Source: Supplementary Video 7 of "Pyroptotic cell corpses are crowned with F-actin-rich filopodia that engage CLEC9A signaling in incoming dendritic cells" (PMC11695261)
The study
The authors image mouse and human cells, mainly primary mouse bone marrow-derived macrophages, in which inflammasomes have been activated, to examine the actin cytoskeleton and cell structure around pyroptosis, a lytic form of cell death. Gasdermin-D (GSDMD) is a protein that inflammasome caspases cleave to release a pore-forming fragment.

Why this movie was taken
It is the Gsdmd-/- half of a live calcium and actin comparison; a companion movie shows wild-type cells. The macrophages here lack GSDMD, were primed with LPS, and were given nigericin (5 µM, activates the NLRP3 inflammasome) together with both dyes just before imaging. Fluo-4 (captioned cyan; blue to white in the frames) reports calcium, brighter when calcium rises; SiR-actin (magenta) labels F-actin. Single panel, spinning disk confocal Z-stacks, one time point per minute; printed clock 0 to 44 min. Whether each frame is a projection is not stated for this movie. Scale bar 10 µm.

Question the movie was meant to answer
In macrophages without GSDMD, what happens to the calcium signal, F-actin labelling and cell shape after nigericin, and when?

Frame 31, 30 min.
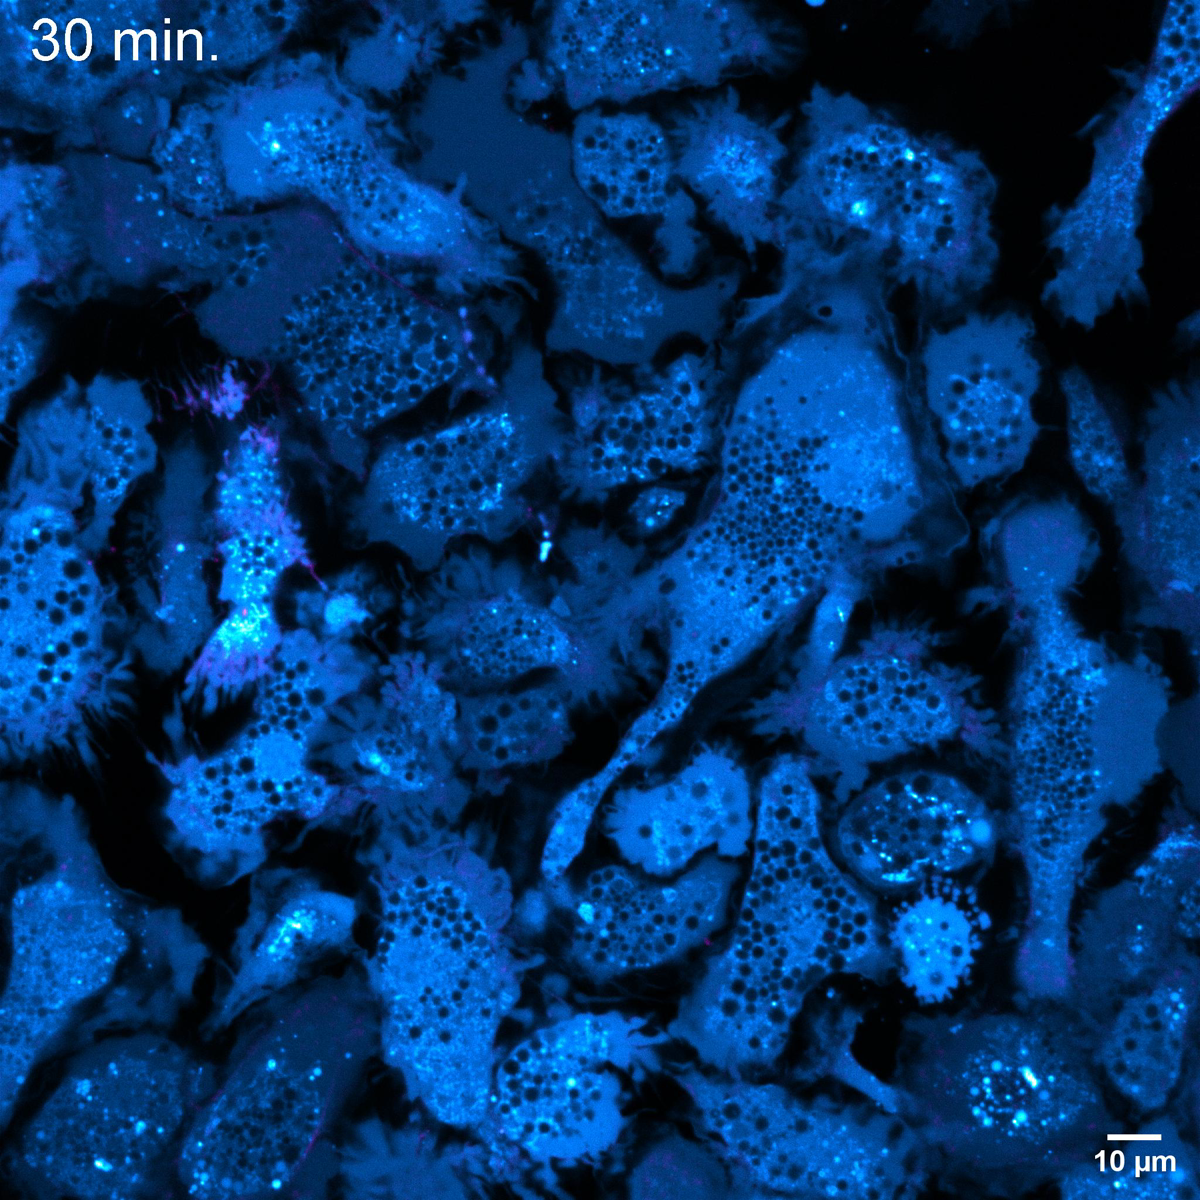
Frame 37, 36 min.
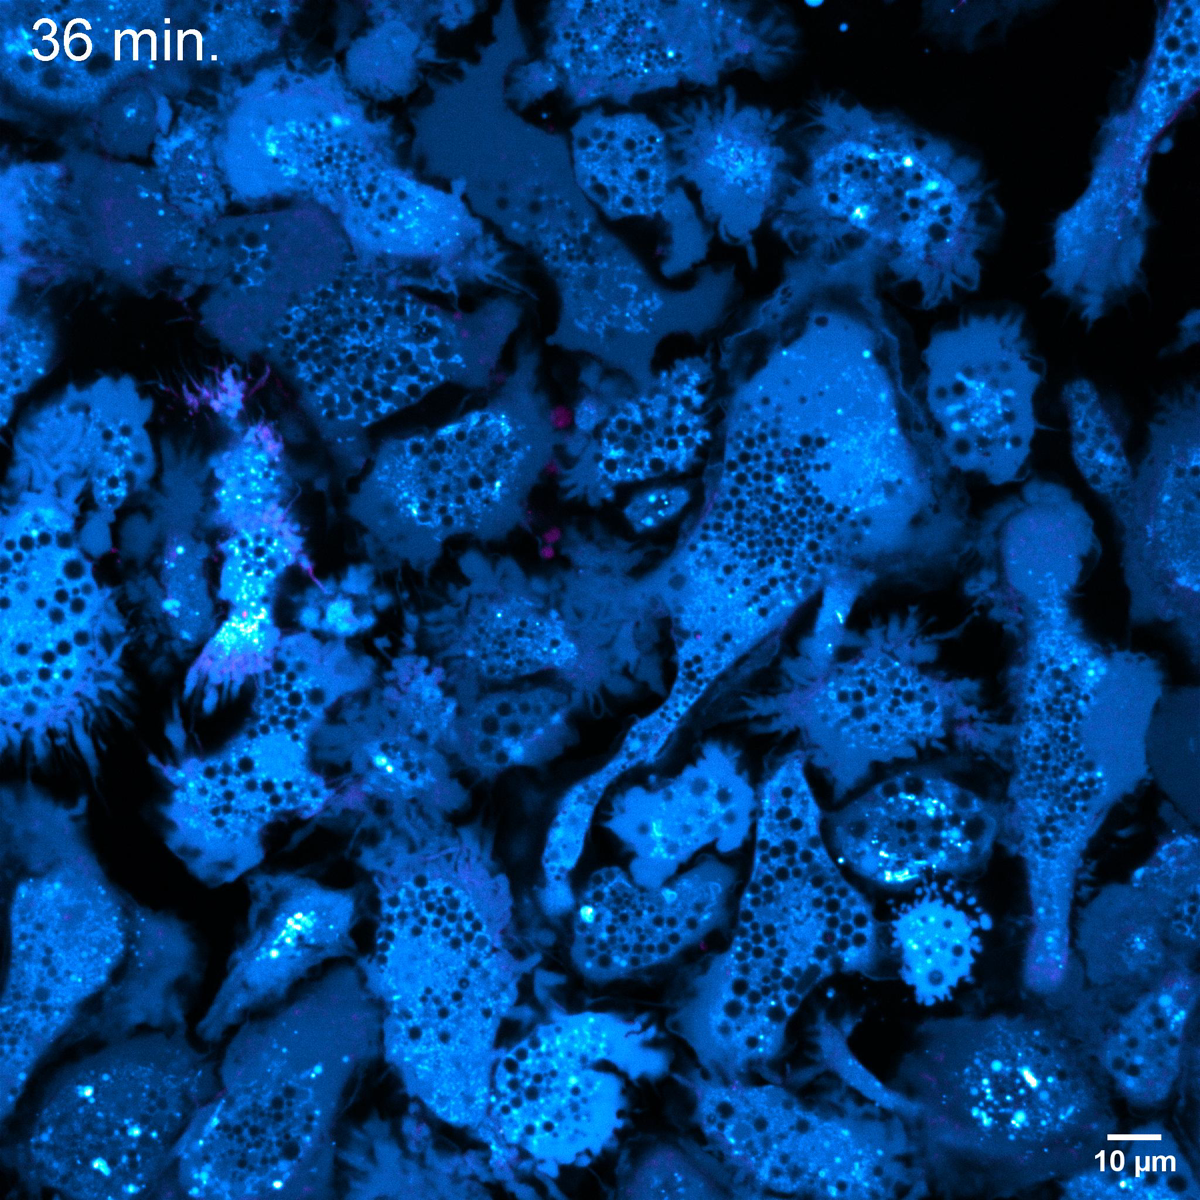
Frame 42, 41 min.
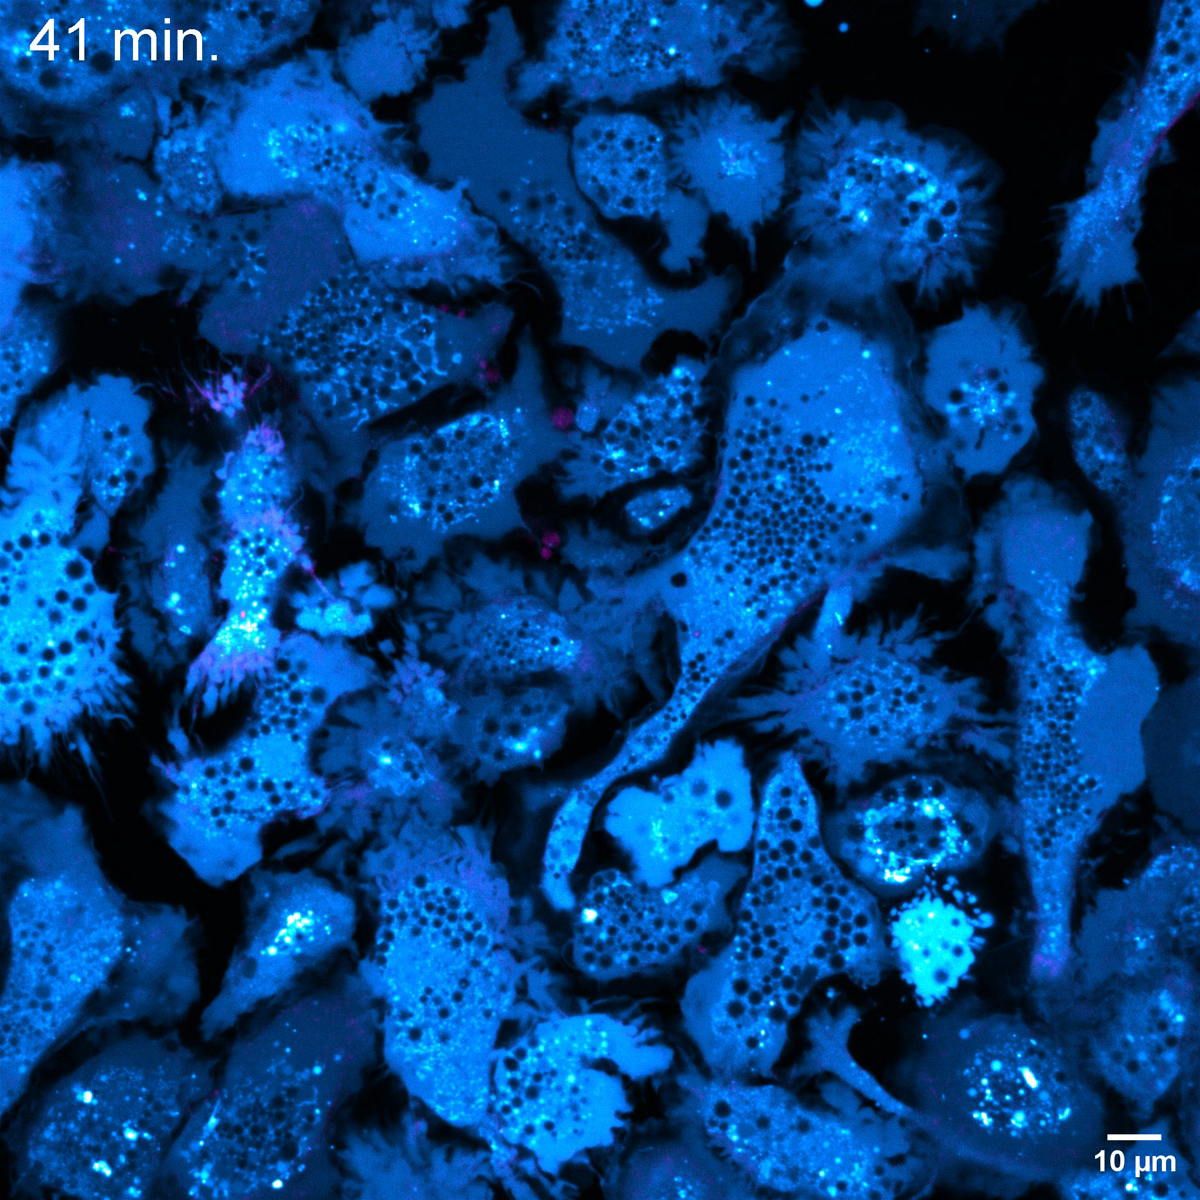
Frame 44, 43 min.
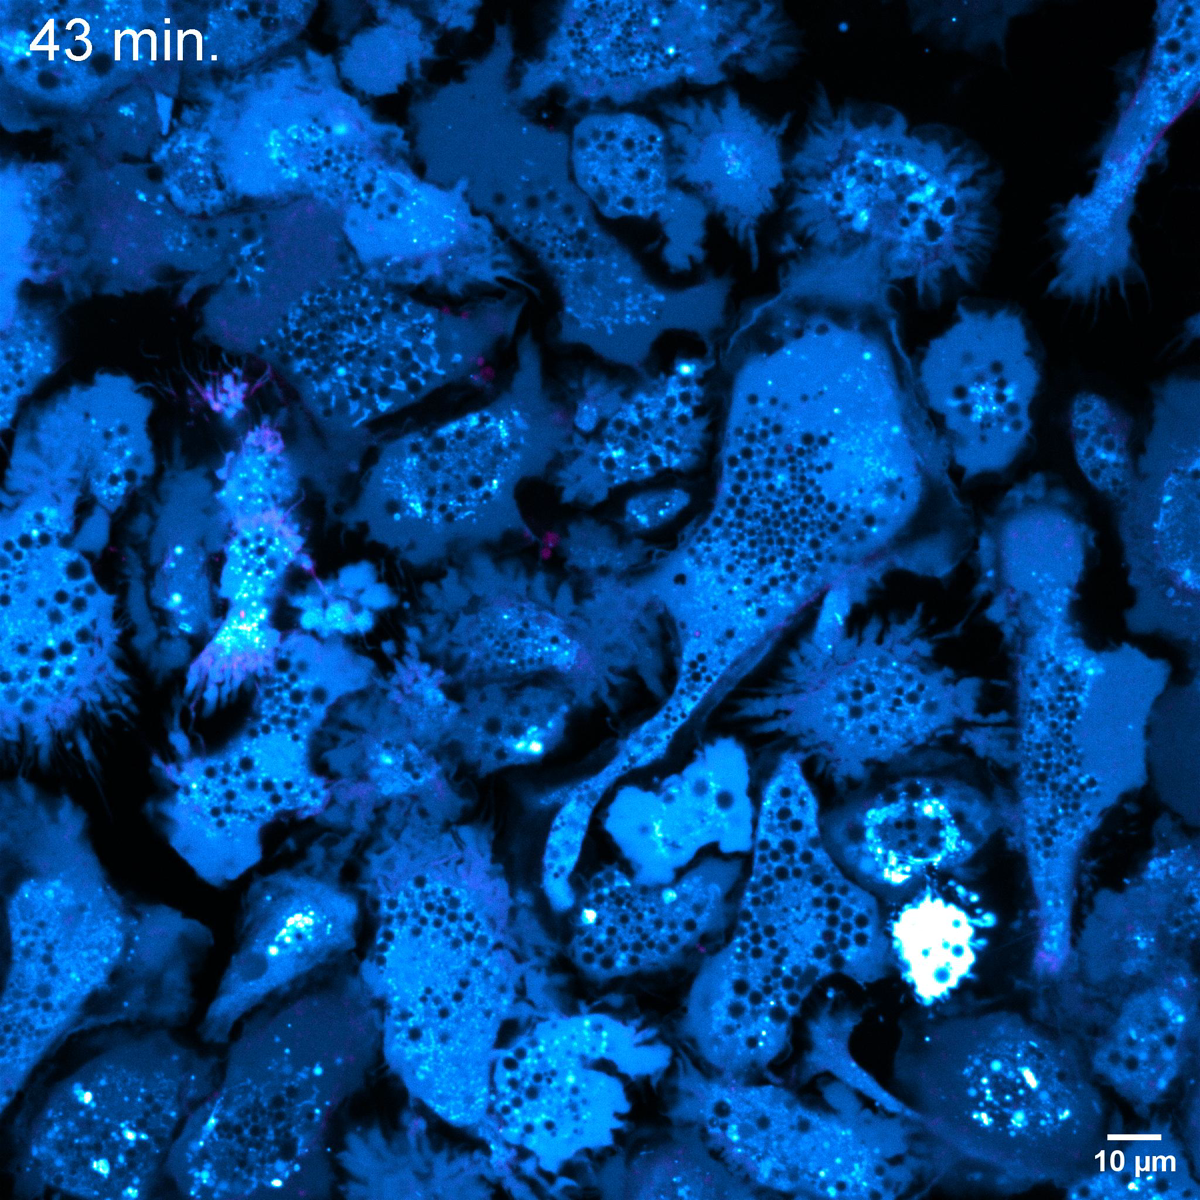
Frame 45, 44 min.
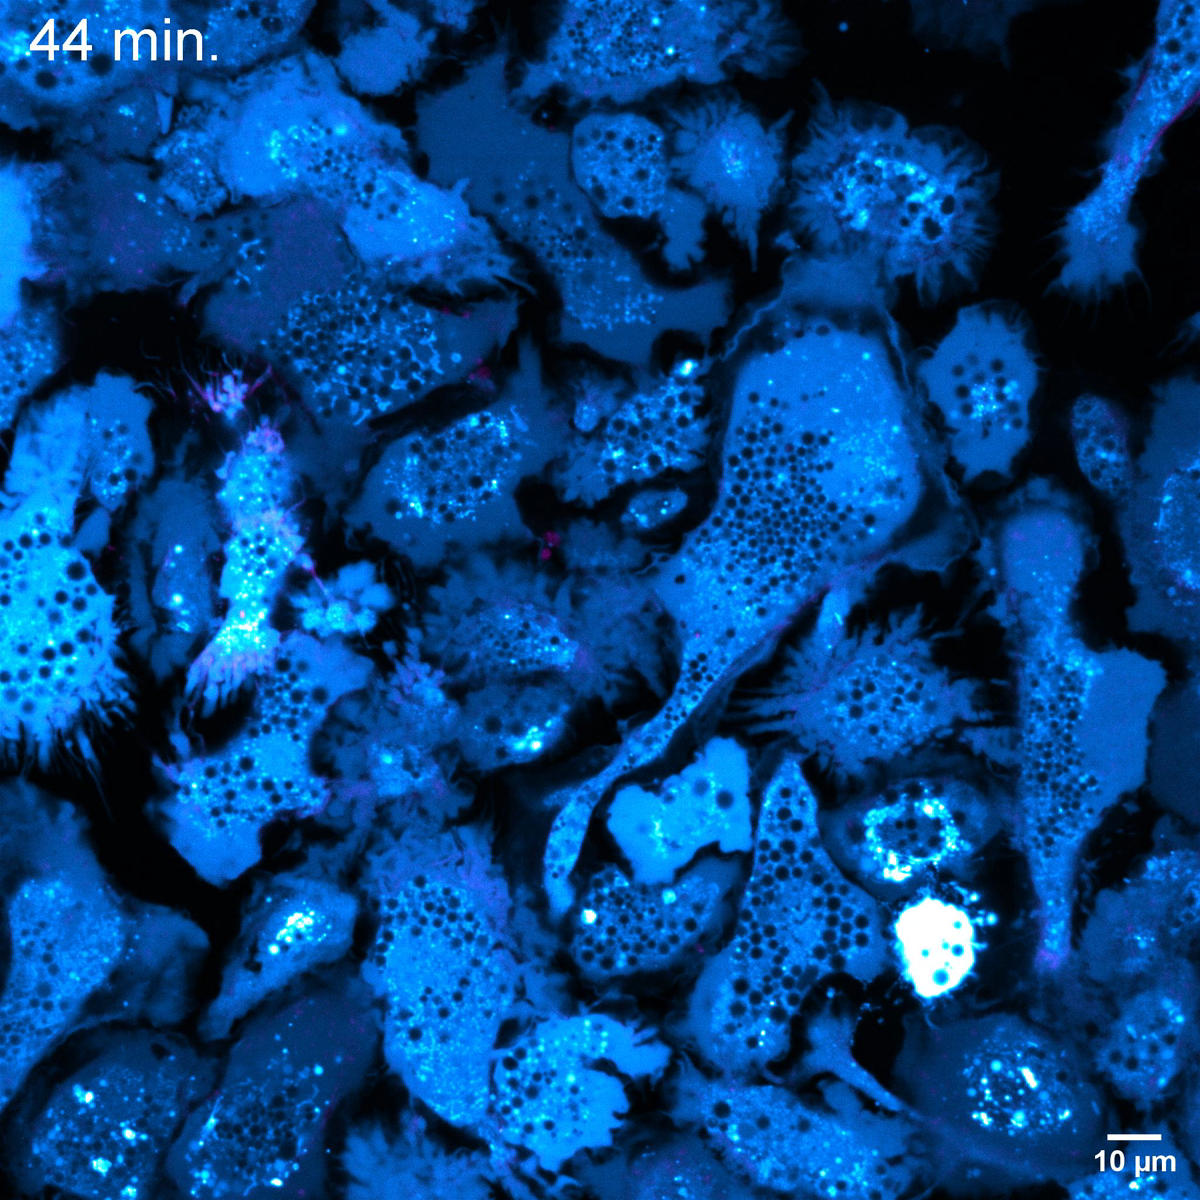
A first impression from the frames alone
One GSDMD-deficient cell undergoes a large, sustained calcium rise without losing its dye. The Fluo-4 signal in this cell steps up at 38 min, reaches a new high at 41 min and is saturated at 43 and 44 min, while neighbours return to normal brightness after the 42 min flash. Its outline and dark vacuoles remain and dye is retained. In wild-type cells a strong surge followed by emptying is attributed to GSDMD pores; here a surge of similar appearance occurs without GSDMD and without emptying, at least for the minutes recorded. It could be store release, a different channel or pore (for example gasdermin E, pannexin or a stretch-activated channel), or the start of apoptosis. It suggests that terminal calcium loading and lysis can be separated. It is a single cell and saturation hides the peak.

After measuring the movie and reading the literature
One GSDMD-less cell brightens sharply before recording ends
In one movie, one compact macrophage lacking the pore protein gasdermin-D brightened more than twofold with a calcium dye in the last seven minutes; it may be dying by apoptosis, but no death marker was used and the recording stops too soon to tell whether it would then burst like normal cells.

First, what could not be tested. This is one cell in one movie. There is no caspase, annexin or membrane-leak marker, no calcium-free medium, no second Gsdmd-/- movie and no untreated one. Cause and mechanism are therefore inference.

What is seen is solid. Macrophages without gasdermin-D should not surge with calcium after nigericin, and in the last eight minutes of this movie only 1 of about 55-66 segments does. A smooth oval cell retracts within five minutes, loses about a quarter of its projected area and leaves beads around its old footprint. At 38 min its Fluo-4 signal steps up, dips, peaks higher at 41 min and is saturated at 43 and 44 min. The 42 min flash doubles the whole field for one frame; the field then returns to 1.01 of its earlier level while this cell stays bright. Light in an unsaturated vacuole suggests a final level about 2.3 times that at 37 min. Projected area stays flat.

The claim that loading and lysis are separated fails for lack of time. Of 13 wild-type cells traced to dye loss, 11 took longer than the 6 min for which this cell is followed, and several sat saturated for minutes. Retained dye is what most of them would also show. The step-dip-step course resembles the paper's wild-type example.

Apoptosis is the likeliest cause, at about even odds. The paper shows shrunken, caspase-3-positive Gsdmd-/- cells with retraction fibres after nigericin, and apoptotic bone marrow macrophages elsewhere show a sustained Fluo-4 rise through T-type channels. Several facts pull the other way. This cell was the brightest segment from 5 min onward, early for inflammasome-driven apoptosis and more like a cell already unwell. It did not shrink during the surge. Beaded strands also occur in nigericin-treated macrophages in Extended Data Fig. 6. Nigericin-treated Gsdmd-/- cells in another study looked swollen, and GSDMD loss abolished early calcium influx after cytosolic LPS. A sick cell unrelated to the inflammasome is thus a strong rival.

The paper says Gsdmd loss blocked calcium uptake. Its averaged curve would hide one cell, and Fig. 2d shows this cell before its surge. The nearest known result is the apoptotic calcium rise in PMC13631255; what is left as new is a single nigericin-treated Gsdmd-/- example. It is a reason to record longer with death markers and an untreated control.

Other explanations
1. Sick or background cell not driven by the inflammasome (ionophore stress, dye or light toxicity), about 33%. FOR: brightest segment from 5 min, early remodelling, 1 of about 55-66 segments, no background rate. AGAINST: LPS-only stills and mean in Fig. 2c,d show no comparable surge, but cannot give a rate of rare cells.
2. Transient channel or store release in a living cell, about 10%. FOR: stepped, with a dip at 39 min. AGAINST: still at or near saturation in the last two frames; no recovery recorded.
3. Optical or volume artefact, about 6%. AGAINST: starts before the flash; gain returns to 1.01; projected area flat. Height and dye loading were not measured, so rounding is not fully excluded.
4. GSDME or another pore: a sub-case of the lead, not separable. Low SiR-actin does not decide it, since the paper reports SiR-actin gain only at rupture.
5. Wild-type contaminant or residual GSDMD: untestable, about 1% (inference).

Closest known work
NEAREST: PMC13631255 (opened in part). Same: Fluo-4, BMDM, sustained calcium rise in apoptotic cells, EGTA- and mibefradil-sensitive. Differs: wild-type or Cas9 cells, BH3 mimetics rather than NLRP3; published 2026. Left as new: only that one nigericin-treated Gsdmd-/- cell shows a rise of this sort within 45 min.
PMC6294780 (opened): Fluo-4 rise precedes PI by 12-15 min (LeTx) or 6-9 min (FlaTox); against my reading, GSDMD loss abolished early calcium influx after LPS transfection (28 Gsdmd-/- cells). LeTx and FlaTox drove Gsdmd-/- cells into fast apoptosis, impeding that test; nigericin not tested for this.
PMC7408007 (opened in part): NLRP3 stimulation of Gsdmd-/- BMDM gives caspase-3/8 cleavage and delayed PI; nigericin cells swollen. No calcium passage returned.
PMC6505044 (opened in part): caspase-1 apoptosis and GSDME-mediated secondary necrosis; no calcium imaging returned.
PMC7190276 (opened in part): Bid-driven secondary necrosis; calpain inhibitors did not delay death; no calcium imaging returned.

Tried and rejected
Loading separated from lysis: not supported. WT time from first reaching 130 to dye loss in 13 traced cells that emptied: 6, 11, 7, 12, 7, 7, 6, 10, 20, 22, 18, 15, 11 min; 11 of 13 took longer than the 6 min available here, and 4 sat saturated for 2-10 min. By block: median 9, 5-95% 4-21 min, 80% over 6. Display scales may differ between movies, and these cells were chosen because they emptied.
Flash as cause: rejected. Shrinkage at the surge: rejected in projection. SiR-actin uptake: none clear. Shed vesicles: beads step with the body at 38 min, not favoured, though out-of-focus light could contribute and one bead fell at 44 min (186 to 142).
Any-window scan: other segments exceeded 1.6x in 6 frames at other times (5 interior or edge others at the coarsest setting, 8-10 at finer ones, up to 8.7x). Many touch the edge and cell movement into fixed masks is the likely cause (not checked one by one), so uniqueness is claimed only for 36-44 min. A block-based scan found one other small transient region.
First segmentation missed the target cell and was discarded.

